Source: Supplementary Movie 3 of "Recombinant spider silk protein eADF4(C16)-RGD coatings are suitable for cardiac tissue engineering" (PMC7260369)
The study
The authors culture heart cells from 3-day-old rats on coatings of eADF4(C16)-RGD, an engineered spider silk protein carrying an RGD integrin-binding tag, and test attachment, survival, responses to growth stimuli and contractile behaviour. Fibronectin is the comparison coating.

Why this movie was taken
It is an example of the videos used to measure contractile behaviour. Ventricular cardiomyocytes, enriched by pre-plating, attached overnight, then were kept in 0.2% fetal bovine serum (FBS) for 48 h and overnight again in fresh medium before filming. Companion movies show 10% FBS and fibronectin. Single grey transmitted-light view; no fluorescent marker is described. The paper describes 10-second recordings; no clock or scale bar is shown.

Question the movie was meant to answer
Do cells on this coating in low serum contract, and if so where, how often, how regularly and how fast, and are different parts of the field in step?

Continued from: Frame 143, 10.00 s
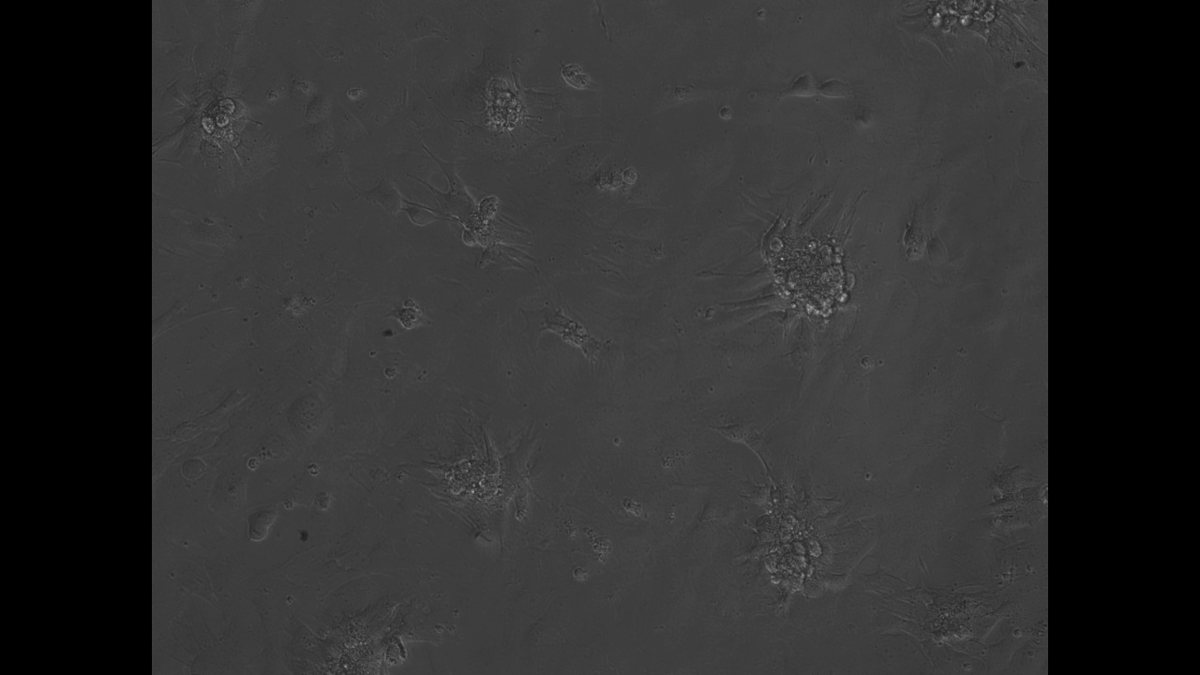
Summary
The cardiomyocyte islands beat throughout, nearly in step. A contraction is under way at 0.00 s, and new ones start near 1.0, 2.1, 3.2, 4.3, 5.4, 6.5, 7.6, 8.7 and 9.8 s. In each beat the cells of an island are drawn toward its centre, by about 2% of the width at the edge of the largest island and about 4% across the fan-shaped one, while the outer ends of the largest island's processes hardly move. Then they recoil fully. Loose bodies on the coating stay still, so this is not compression or stage motion.

In heart cells generally, depolarisation opens L-type channels, calcium release shortens the myofilaments, and SERCA and sodium-calcium exchange let them relax. Here the shortening loads islands that stay attached to the silk, probably through RGD-bound integrins, and they do not slip or detach over 10 s.

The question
The cells contract, in both large islands, the fan-shaped island, those at the field edges and most smaller groups. The mean interval is 1.10 s, near 55 beats per minute, varying by 0.01-0.02 s and lengthening slightly from about 1.08 to 1.11 s. Amplitude stays constant within a few per cent. Shortening takes about 0.11 s, relaxation about 0.19 s and the whole movement about 0.4 s, followed by about 0.7 s of rest; velocity needs a scale. All beating groups contract within about 0.05 s of each other in a repeating order, with the largest island about 0.04 s behind the island with the long process. One small rounded group does not move.

The serum level is in doubt. The other three movies are two continuous sheets and one further island culture. By file order, and with the supplement listing silk in low serum before silk in 10% FBS, this movie could be the 10% FBS one. The other island culture beats only three times in 10 s, about every 2.5-3.1 s. One field per condition cannot establish a serum effect.

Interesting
Separate islands share one rhythm with a fixed order. Current through bridging cells is the simplest route: in other cultures, fibroblasts between cardiomyocytes pass the beat with a few milliseconds' delay per cell (PMC3123623), and synchrony over up to 300 µm of fibroblasts is reported (PMC5797104). Strain can also entrain cells about 100 µm apart on soft gels (PMC5797104), but a thin coating on a stiff coverslip should transmit less. Confidence is high for synchrony, low to moderate for the route. Calcium imaging with a gap-junction blocker, or cutting the flat cells between islands, would test it.

In the other island culture the delays reach about 0.17 s and the leading island changes on the third beat. Its pacemaker site probably shifts, whereas here one site seems to lead throughout. Confidence is moderate. Longer recordings with voltage dye would show whether faster, steadier pacing goes with a fixed leader.

The long process ends in a small spread sheet that also contracts inward with its island, and the flat cells elsewhere show no clear beat. The sheet may be a thin cardiomyocyte joined to the island by the process, not a passive anchor. Confidence is moderate. Staining for cardiac troponin, connexin 43 and vinculin, with traction-force imaging on silk-coated soft gels, would separate the two.

